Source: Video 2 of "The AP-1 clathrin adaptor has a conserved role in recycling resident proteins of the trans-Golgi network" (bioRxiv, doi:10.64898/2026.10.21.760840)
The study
The authors knock out the µ1A subunit of AP-1 in human RPE-1 cells and study the localization and membrane-traffic function of this adaptor.

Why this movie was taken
It follows a soluble secretory cargo by inverse FRAP in live cells. ESCargo, a red fluorescent (DsRed-Max-based) protein held as aggregates in the ER, was released by adding the small molecule SLF. After 10-15 min, cargo fluorescence outside the Golgi was photobleached, and the unbleached Golgi pool was then filmed. The Golgi is marked by GalNAc-T2-HaloTag labeled with the far-red dye JFX650. Colors are not stated in the caption; from the methods, green should be the Golgi marker and magenta the cargo. Two parts play one after the other: first a wild-type cell, then a µ1A knockout cell. Each frame is an average projection of a confocal z-stack, 60 s apart; the printed clock runs from 00:00 to 40:00 (min:s) and should restart for the second part. Imaging began roughly 20 min after SLF. Scale bar 5 µm.

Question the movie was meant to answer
What happens over time to the unbleached cargo at the Golgi, and does it differ between wild-type and µ1A knockout cells?

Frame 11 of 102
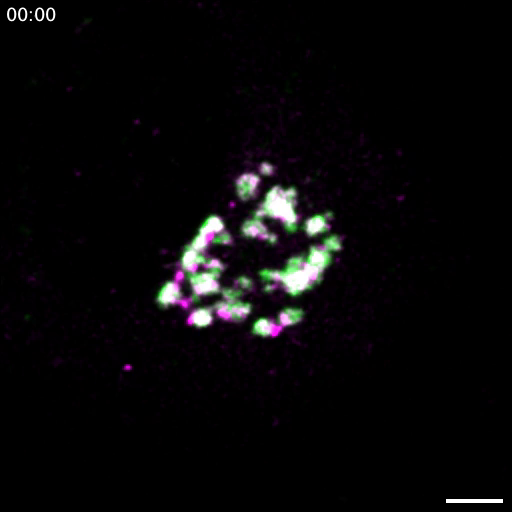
This is the Golgi of the wild-type RPE-1 cell named on the opening title card, loaded with a synchronised wave of soluble secretory cargo. SLF dissolves ESCargo aggregates in the ER lumen; the freed protein leaves in COPII-dependent carriers, crosses the Golgi stacks and normally exits from the trans-Golgi network (TGN) in carriers that fuse with the plasma membrane. GalNAc-T2, a resident glycosylation enzyme, marks the cisternae. AP-1 recruits clathrin on TGN and endosomal membranes to sort transmembrane proteins. ESCargo is lumenal, so it cannot bind this cytosolic adaptor directly, and any effect of losing µ1A would have to act through a receptor or through Golgi membrane recycling. Bleaching cargo outside the Golgi means the experiment mainly follows departure of the pool already there.

At 00:00, roughly 20 minutes after SLF, that pool is still largely inside the Golgi: cargo overlaps GalNAc-T2 in most of the clustered stacks, and the surrounding cytoplasm is nearly dark, as expected after bleaching. Several cargo-rich spots lacking much enzyme abut the stacks. They are probably TGN or forming carriers, although unbleached pre-Golgi membranes are possible. The few isolated cargo puncta farther out could be departing carriers or bleaching survivors; one frame cannot show their direction.

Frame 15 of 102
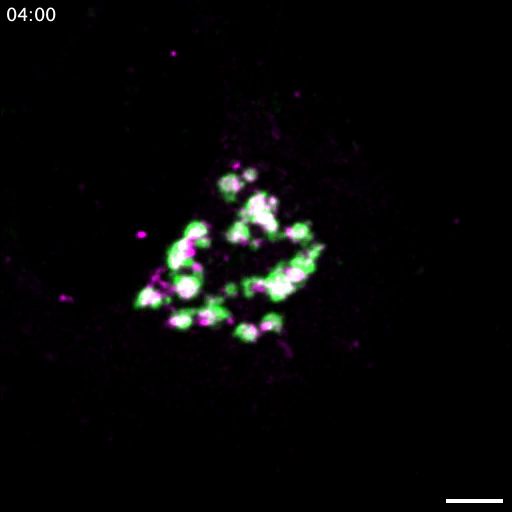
Cargo is starting to leave the Golgi, and within the stacks it is separating from the resident enzyme. At 00:00 the two overlapped almost completely. By 04:00 GalNAc-T2 stands out alone along many stack edges, while cargo sits in smaller patches within or beside them. Loss of cargo from enzyme-rich cisternae as it moves toward the TGN would produce this pattern, but most of the pool is still inside.

The export membranes remodel faster than the stacks. Between the stacks on one flank, compact cargo spots become a thin, branching network, probably TGN tubules. At the lower edge, a spot attached to a mini-stack is replaced at 03:00 by a free one nearby, which suggests budding, though one-minute sampling cannot prove it. A faint curved cargo tubule lies there at 04:00.

Enzyme-free cargo puncta occupy new peripheral positions each minute, so many are probably mobile post-Golgi carriers rather than stationary bleaching survivors. GalNAc-T2 stays in the stacks, as expected for selective export.

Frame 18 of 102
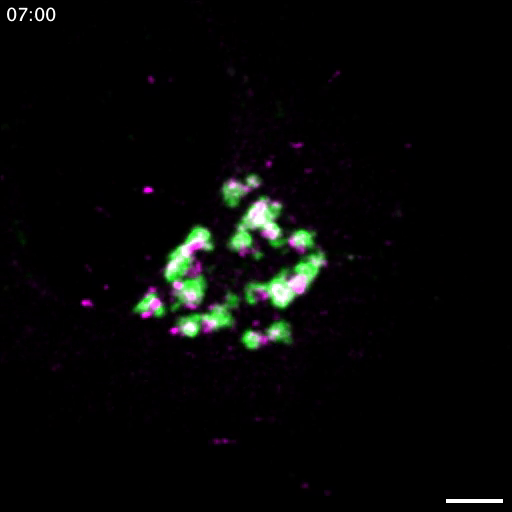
The stacks keep emptying cargo from their enzyme-rich cisternae, and what remains gathers into discrete domains at their sides. In the uppermost mini-stack, cargo spread through most of the GalNAc-T2 area at 04:00 shrinks to one corner by 06:00 and a small spot by 07:00. Acquisition bleaching could dim cargo but would not relocate it. Forward transport would, as would cisternal maturation, with enzyme recycled out of cargo-bearing membrane. Stacks are unloading unevenly: the largest on the opposite flank still holds much cargo.

The putative TGN network between the flank stacks condenses into compact spots by 05:00 and is largely gone by 07:00, consistent with its breaking into carriers. The faint tubule was already gone at 05:00.

More faint, often elongated cargo structures lie in the periphery, consistent with ongoing export. However, two bright puncta may persist throughout, wandering only a few micrometres with no steady outward course, so not every peripheral spot need be a direct exocytic carrier; some could be endosomes or bleaching survivors.

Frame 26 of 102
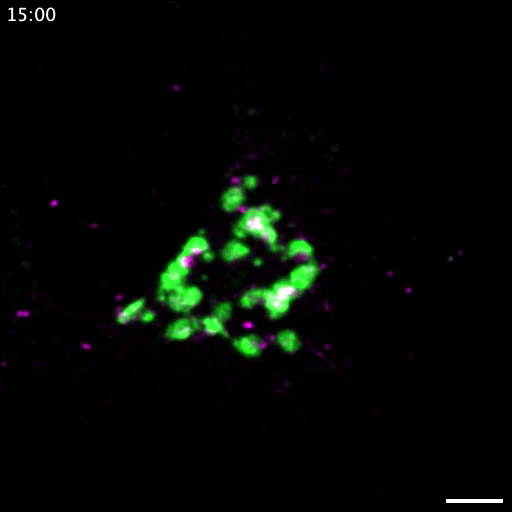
Most of the Golgi has now unloaded its cargo wave, while GalNAc-T2 stays in stacks that keep much the same arrangement: by 15:00 roughly a quarter to a third of the displayed cargo remains. The outlying mini-stack shows the sequence best: its cargo shifts to one side by 08:00, lies mostly beside the enzyme at 10:00, and is almost gone by 12:00. By 15:00 substantial overlap remains mainly in two large stacks on opposite sides of the ring. This unevenness argues against acquisition bleaching as the sole cause of the loss, and perhaps reflects different starting loads or export rates.

Enzyme-poor cargo spots come and go beside the stacks from minute to minute, probably as TGN domains forming and releasing carriers. One between the two lower mini-stacks recurs throughout, perhaps a longer-lived exit domain. Peripheral cargo puncta are most numerous at 09:00-12:00, about three times as many as in the first minutes, just when the Golgi is losing cargo fastest, and they tend to thin out afterwards. Carriers in transit would track export in this way, and their later thinning is consistent with fusion and release of soluble cargo, although no fusion is resolved. One bright peripheral punctum stays nearly in place until 12:00, which suits an endosome or paused carrier better than steady outward transport.

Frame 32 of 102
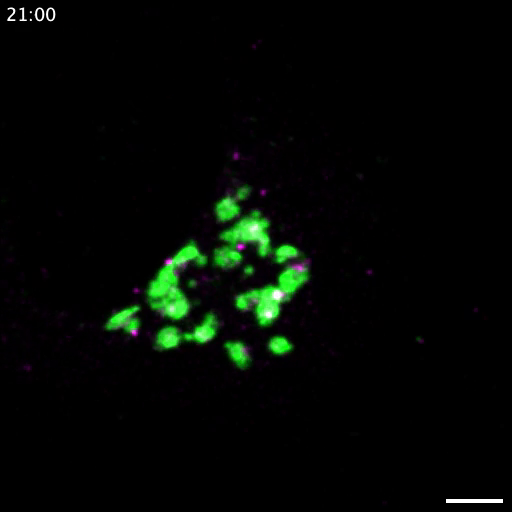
The wave is in its tail: export has slowed to a trickle because little cargo is left to package. Cargo in the two best-loaded stacks, still broad patches inside the GalNAc-T2 area at 15:00, contracts by 21:00 to a faint centre in the upper stack and two compact spots in the lower one. Fewer and fainter cargo puncta occupy the periphery by 20:00-21:00, as expected if carriers are consumed by fusion faster than the depleted TGN makes new ones; accumulated bleaching may add to the dimming.

Not all exit sites empty together. The enzyme-poor domain between two stacks on one flank persists throughout, whereas the recurrent one between the lower mini-stacks is last clear at 18:00. One punctum lingers just outside a lower mini-stack from 16:00 to 18:00, so departure need not be immediate.

The Golgi itself also remodels: a thin GalNAc-T2 bridge linking two lower mini-stacks is lost by 19:00, probably a severed or retracted ribbon tubule, while both stacks keep their enzyme.

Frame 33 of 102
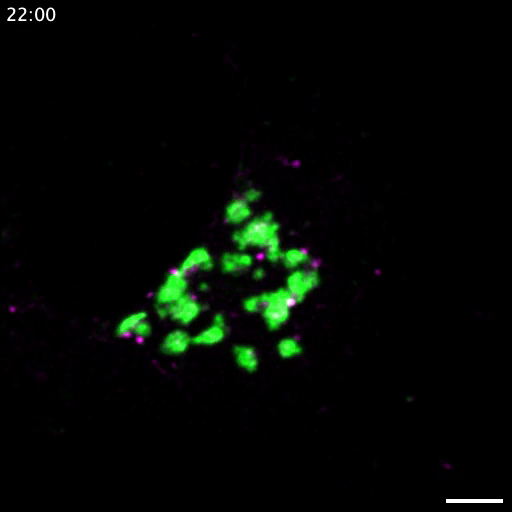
Even this late, the Golgi is still moving its remaining cargo out of enzyme-rich membrane and into exit domains. In the lower of the two best-loaded stacks, one of the two compact cargo spots fades within the minute, while the other shifts to the stack's edge, next to its neighbour. This suggests local delivery to TGN membrane, although fading alone cannot distinguish export from dispersal within the stack.

The long-lived enzyme-poor domain between the flank stacks is replaced by two separate puncta just outside them, as if it had divided, perhaps by fission into carriers. A second punctum appears beside the outermost mini-stack. Farther out, a cargo punctum trails a faint tail, and a thin curved cargo strand lies below the Golgi; both suit tubular carriers, with direction unresolved.

The whole Golgi shifts by about 1 µm together, so that displacement is not cargo transport. A GalNAc-T2 link now nearly spans the first and second lower mini-stacks. This is a different pair from the second and third, whose bridge was lost by 19:00 and has not re-formed, so ribbon contacts are being made at one place after being lost at another.

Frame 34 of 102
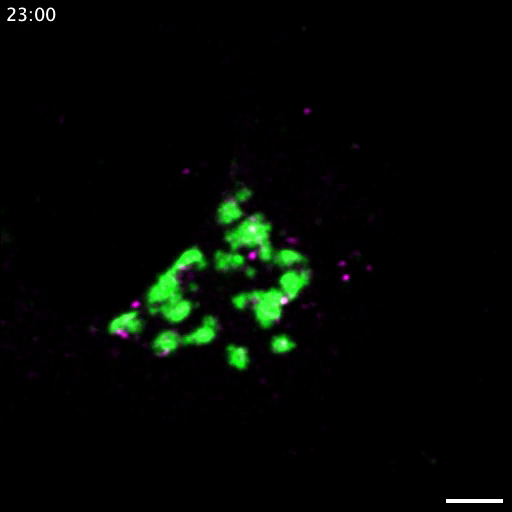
The nearly empty Golgi is still releasing cargo, and release seems to come in small bursts from individual exit sites. The two puncta left where the long-lived flank domain divided have gone from their positions, and a loose group of cargo puncta now lies roughly 4 µm outside that flank. This supports fission into carriers, but motor-driven carriers can travel many micrometres in a minute, so I cannot match individual puncta. One member of the group may be an older punctum that simply drifted with the Golgi. The tailed punctum and curved strand are also gone, as expected for mobile tubular carriers.

Other sites hold on to their cargo: the compact spot below the upper stack and the one at the lower stack's edge keep their places relative to GalNAc-T2. In the upper stack, diffuse cargo tightens into one small spot, and a lower mini-stack gains a cargo-rich rim. Both suit late concentration into exit domains, which may therefore fill and empty independently.

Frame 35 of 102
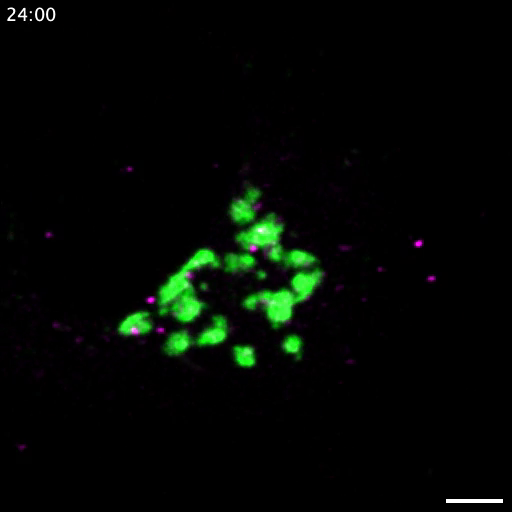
Individual exit sites keep discharging the last cargo on their own schedules. The bright spot at the junction between the lower stack and its neighbour, which had held its place a minute ago, is gone. Cargo also leaves the rim of a lower mini-stack, and a punctum appears between that stack and the outermost one. Local budding would explain both losses, though neither carrier can be traced.

Beyond that flank, the loose group of puncta has given way to two bright ones about 6-7 µm farther out. If these are the same carriers, they travelled at roughly 0.1 µm/s on average, well within microtubule-motor range; new carriers from the junction are equally possible.

The whole Golgi again shifts about 1 µm, back the way it came two minutes ago, so part of this is probably movement of the cell or sample as a whole. The punctum beside the outermost stack keeps its place there, which shows only that it is not being carried away. The spot below the upper stack does not follow, so it may already be detached. Cargo inside the upper stack remains concentrated, still awaiting export.

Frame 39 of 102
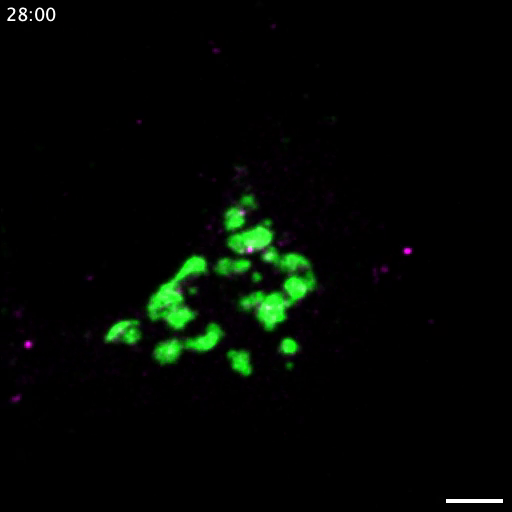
The Golgi discharges most of its last concentrated cargo. The clearest export event yet starts at the outermost mini-stack: its cargo spot sits at the rim at 25:00, and at 26:00 an elongated cargo structure lies just outside, while the stack, still rich in GalNAc-T2, has emptied. A bright punctum then appears farther out at 27:00 and about 4-5 µm beyond that at 28:00. This suits a tubular carrier leaving along microtubules toward the cell surface, although the nearby flank punctum of 25:00 could also be its source.

The upper stack's concentrated cargo shrinks to its edge by 26:00 and is nearly gone a minute later. The spot below it stays adjacent throughout, so my suggestion that it had detached now looks less likely; a retained TGN exit domain fits better.

On the opposite side, one bright peripheral punctum barely moves for four minutes, so it is probably a paused carrier or endosome, while its neighbour leaves its position.

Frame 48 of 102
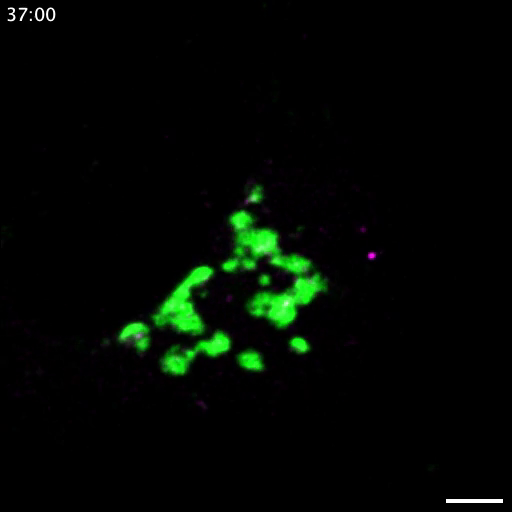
The wild-type Golgi has now exported nearly all of its cargo wave. The exit domain below the upper stack empties between 28:00 and 30:00. At 29:00 a separate compact cargo spot appears at the inner edge of the lower stack and is gone a minute later, so late cargo can still concentrate and leave a site within about two minutes, or pass by in a carrier. After that only faint, shifting traces remain in a few stacks, most consistently near the junction of the lower stack and its neighbour. A faint patch between the two lobes of the outermost mini-stack at 37:00 may be late residual cargo, so calling that stack "emptied" was too strong. GalNAc-T2 stays in the stacks throughout, even as a link forms between the upper stack and the mini-stack above it by 32:00, so the ribbon remodels without losing its enzyme.

The last bright puncta behave differently. One nears the field edge by 32:00 and is gone by 34:00, by leaving view or fusing. The paused one holds still until 34:00, then runs about 2 µm toward the Golgi, slips back somewhat, and runs inward more than 2 µm again in the final minute, ending about 4 µm closer. Such stop-and-go inward movement suits dynein-driven movement of an endosome or lysosome better than direct exocytosis.

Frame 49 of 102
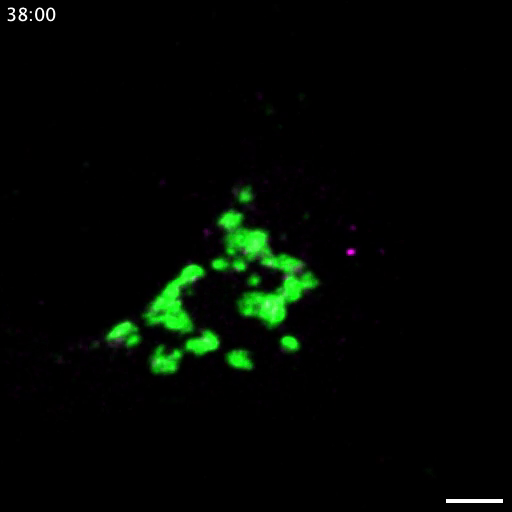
The wild-type Golgi is essentially empty of cargo, and this minute shows only small adjustments in what remains. In the outermost mini-stack, the faint cargo patch moves from between the two lobes to the stack's outer edge, enzyme-poor membrane that could be a last TGN domain. Traces in the lower stack and its neighbours shift too, but they are too dim to call export. A faint elongated cargo structure below the Golgi is gone, perhaps a carrier.

GalNAc-T2 stays in the stacks, although the thin bridge between the two lower mini-stacks opens again, fitting repeated transient contact.

The whole Golgi moves about 1 µm away from the bright peripheral punctum, in the same direction the punctum travels. The punctum covers nearly 2 µm, so it gains only about 1 µm on the Golgi, while its faint companion simply keeps pace with the Golgi. Inward transport therefore continues, but slowly, still more like an endosome or lysosome than an exocytic carrier.

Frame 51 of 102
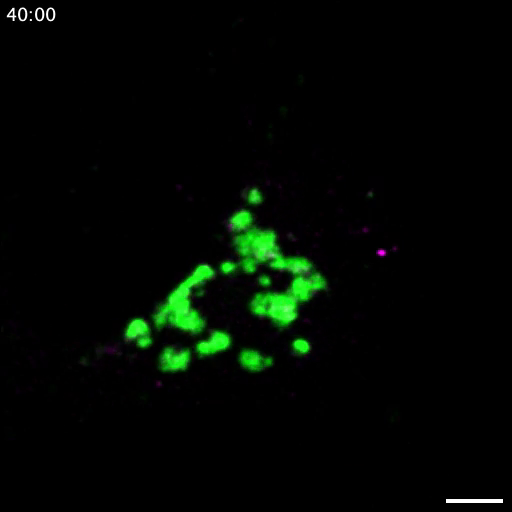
The wild-type Golgi ends its 40 minutes nearly clear of soluble cargo, with GalNAc-T2 still bright in its stacks: secretory cargo left while the resident enzyme was retained. A little export may continue. The faint patch at the outermost mini-stack's edge fades from the rim by 39:00, and a dim elongated cargo structure lies about 2 µm outside at 40:00, probably a late carrier, although faint material was already nearby. This nearly complete clearance, mostly within the first 20 minutes, is the benchmark for the µ1A knockout.

The bright peripheral punctum reverses, moving about 1.5 µm outward relative to the Golgi by 39:00, then simply keeping pace with it. My statement that inward transport continues no longer holds; back-and-forth motion suits an endosome or lysosome pulled by opposing motors, though its identity remains unproven.

The two lower mini-stacks touch at 39:00 and separate by 40:00, another transient contact.

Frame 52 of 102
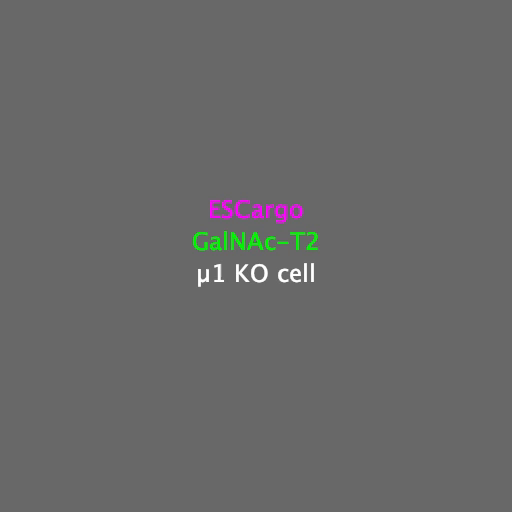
No cell is visible here: a title card ends the wild-type sequence and introduces the µ1 knockout, naming ESCargo and GalNAc-T2 in the same way as the wild-type card that opened the movie.

The next cell lacks the medium subunit of AP-1, which recognises cargo proteins and helps recruit clathrin; loss of any one subunit inactivates the complex [PMC8806629]. If soluble cargo needs AP-1 to leave, directly in its carriers or indirectly through a receptor, ESCargo should linger in the stacks or TGN beyond the roughly 20 minutes the wild-type Golgi took to clear most of it. If AP-1 mainly recycles membrane proteins, cargo could leave normally while the resident enzyme or Golgi shape changes. Normal clearance would argue that AP-1 is dispensable for this cargo. With one cell per genotype, starting load and cell-to-cell variation will limit the comparison.

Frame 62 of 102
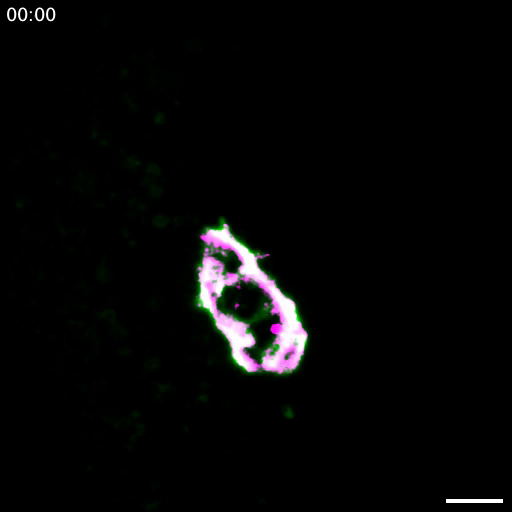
The µ1A knockout cell has loaded its Golgi with the cargo wave, so ER exit and delivery into the stacks do not require AP-1. ESCargo overlaps GalNAc-T2 almost throughout a largely continuous ring-shaped ribbon, about 15 µm long and 8 µm wide, more joined up than the wild type's clustered stacks. That shape may simply be cell-to-cell variation. The cargo display is saturated over about 40% of the enzyme-rich area, against about 16% in the wild type at 00:00, so early loss or fine separation of cargo from enzyme could be hidden. Because the display scaling of the two cells is unknown, this does not show that the knockout started with more cargo.

Some export membrane is already present: a thin cargo tubule about 1 µm long projects from the outer face, and a bright, enzyme-poor cargo body about 1 µm across abuts the inner face, probably a TGN domain or large forming carrier. Almost no cargo puncta lie outside the ring, as bleaching should ensure. Faint GalNAc-T2 puncta are scattered through the periphery, perhaps enzyme that has leaked into vesicles or endolysosomes, or just background dye. Clearance has yet to be tested.

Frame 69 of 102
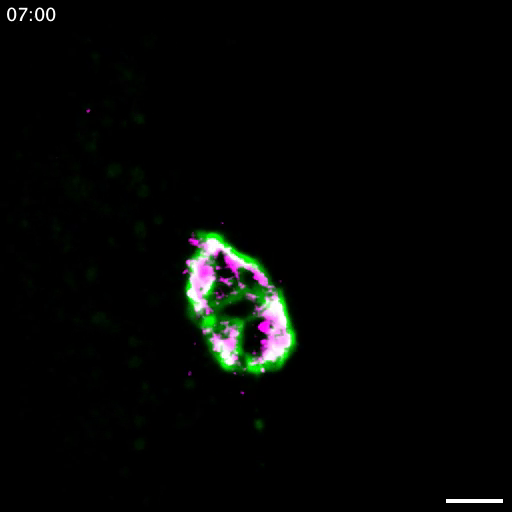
Without µ1A, the Golgi still separates cargo from its resident enzyme and begins to export it, so neither step strictly requires AP-1. A rim of GalNAc-T2 without cargo is already clear along the outer face by 03:00-04:00. By 07:00 it runs along much of the outer rim and a cleared stretch of one flank, while ESCargo breaks into patches lying mostly toward the inside of the ring. That offset suggests that much of the trans side faces inward. Separation starts no later than in the wild-type cell: the share of enzyme-rich area still showing clear cargo falls to about 56% by 07:00 in both, although saturation could mask early changes in this cell.

Export membranes are active: the outer tubule shortens, leaves a detached punctum at 02:00-03:00 and is gone by 04:00, which suggests fission, and an enzyme-poor cargo network branches across the upper interior from 05:00. Only a few cargo puncta have appeared outside, mainly at 06:00-07:00. The large inner-face cargo body persists throughout, which suits a stable TGN domain better than a carrier about to leave.

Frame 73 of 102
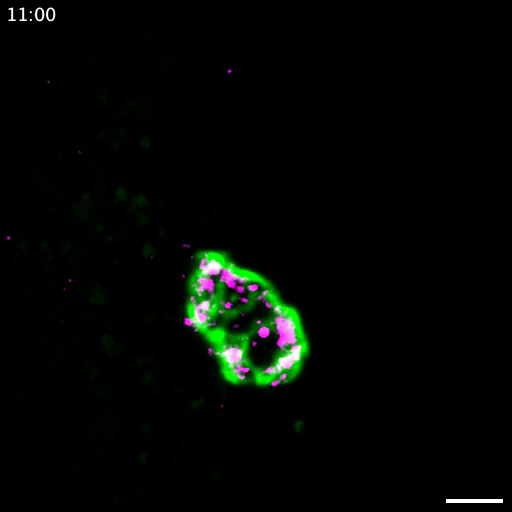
The AP-1-deficient Golgi is exporting cargo steadily, and its export membranes are breaking from sheets and tubules into separate bodies. ESCargo still fills long stretches of the GalNAc-T2 ribbon at 08:00, but by 11:00 it has shrunk to patches and left the enzyme largely alone along the outer rim. The fastest step comes between 09:00 and 10:00, when a thin cargo strand crossing the upper interior and the continuous band beside it give way to discrete, enzyme-poor globules. TGN tubules undergoing fission would produce this pattern, although cargo condensing into swellings along membrane that is still connected could look the same.

The large inner-face body bulges from the stack at 09:00 and appears as a separate sphere at 11:00, so my stable-domain reading is weakened; a thin link could still be unseen. Cargo puncta become more numerous in the periphery from 10:00, some over 15 µm away, which supports long-range carrier transport without µ1A. Displayed Golgi cargo reaches about half its starting value near 11:00, as in the wild type, but saturation and unknown display scaling prevent a strict comparison of rates.

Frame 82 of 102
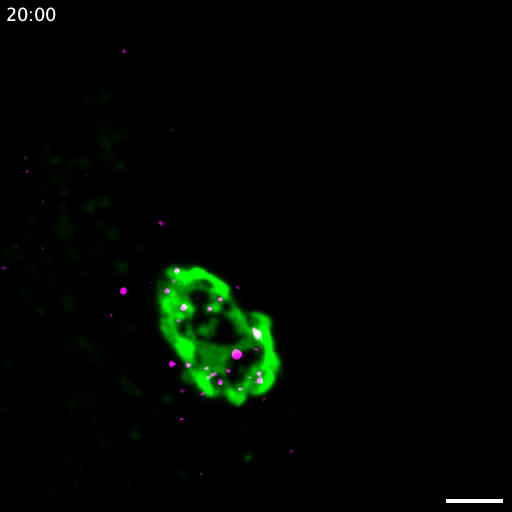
The µ1A knockout Golgi clears most of its cargo wave and keeps its enzyme, so bulk export of ESCargo does not require AP-1. Broad patches inside the GalNAc-T2 ribbon at 11:00 break into clusters by 14:00-15:00, and by 20:00 only scattered compact spots remain, about 7% of the displayed starting cargo. That is at least as clear as the wild type at the same clock time, although one cell per genotype, saturation and unknown display scaling rule out a strict comparison of rates. Bright peripheral cargo puncta roughly double to triple in number as the ribbon empties, consistent with ongoing release of carriers. They still hold only a few percent of the signal the Golgi has lost, so most cargo does not stay in visible puncta, as expected if carriers fuse and release it.

The large inner-face body behaves differently. It abuts the flank's cargo patches at 12:00-16:00, so the separation I saw at 11:00 was not lasting, then stands apart from 17:00 as a bright sphere about 0.9 µm across. Its persistence argues against bleaching as the sole cause of clearance; it is perhaps a retained TGN domain, an endolysosome or undissolved aggregate. Between 19:00 and 20:00 the cell or sample shifts about 2 µm, carrying faint peripheral structures along with the Golgi, and one flank of the ribbon becomes notched.

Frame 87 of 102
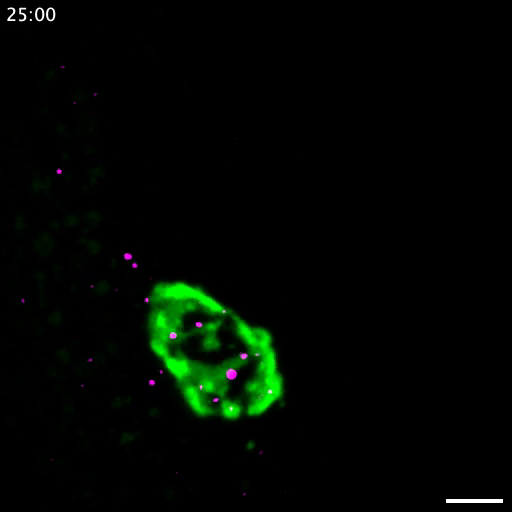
The µ1A knockout Golgi is in the tail of its export wave, clearing leftover cargo from many small exit sites at different times. Roughly twenty cargo spots in the GalNAc-T2 ribbon at 20:00 fall to about half that number by 25:00, mostly along the lower rim and the upper end, while the enzyme stays put. As in the wild-type cell, the last cargo is concentrated and emptied piecemeal without AP-1.

The brightest ribbon spot, beside the notch, shrinks and reaches the enzyme-poor inner face by 24:00, probably cargo passing into TGN membrane. A spot in the opposite flank persists throughout. Several puncta gather just outside the upper end at 21:00-22:00, close to where a rim spot disappeared, which suggests local release. However, a bright punctum beyond that end comes back about 1 µm toward the Golgi at 25:00, and another lingers beside the flank, so some could be endosomes.

The large sphere barely changes, so it is unlikely to be an ordinary exocytic carrier. The ribbon's notch becomes shallower in the final minute.

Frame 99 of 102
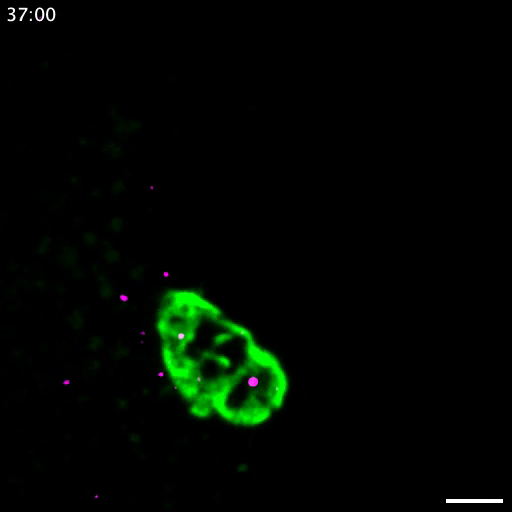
The µ1A knockout Golgi sheds nearly all its remaining ordinary cargo while GalNAc-T2 stays in the ribbon, so even late clearance can proceed without AP-1. About ten cargo spots at 25:00 fall to one bright spot and a few faint ones by 37:00, besides the large sphere. A spot reaches the outer rim by 35:00 and is gone by 37:00, when two puncta lie outside that end. Release is plausible but untraced.

The opposite-flank spot is probably not a fixed exit domain, as I implied: similar spots occupy the inner face at 29:00-31:00 and the flank again at 33:00.

The sphere persists. The small spot beside it closes in by 29:00 and is gone from there by 30:00, when an equally bright spot lies about 3 µm up the same flank. It may therefore have moved along the ring rather than fused or been exported. One peripheral punctum, if the same throughout, drifts about 7 µm outward in 12 minutes, slow on average for motor transport unless it pauses often.

The ribbon also remodels, its lower end closing into a loop around the sphere by 33:00.

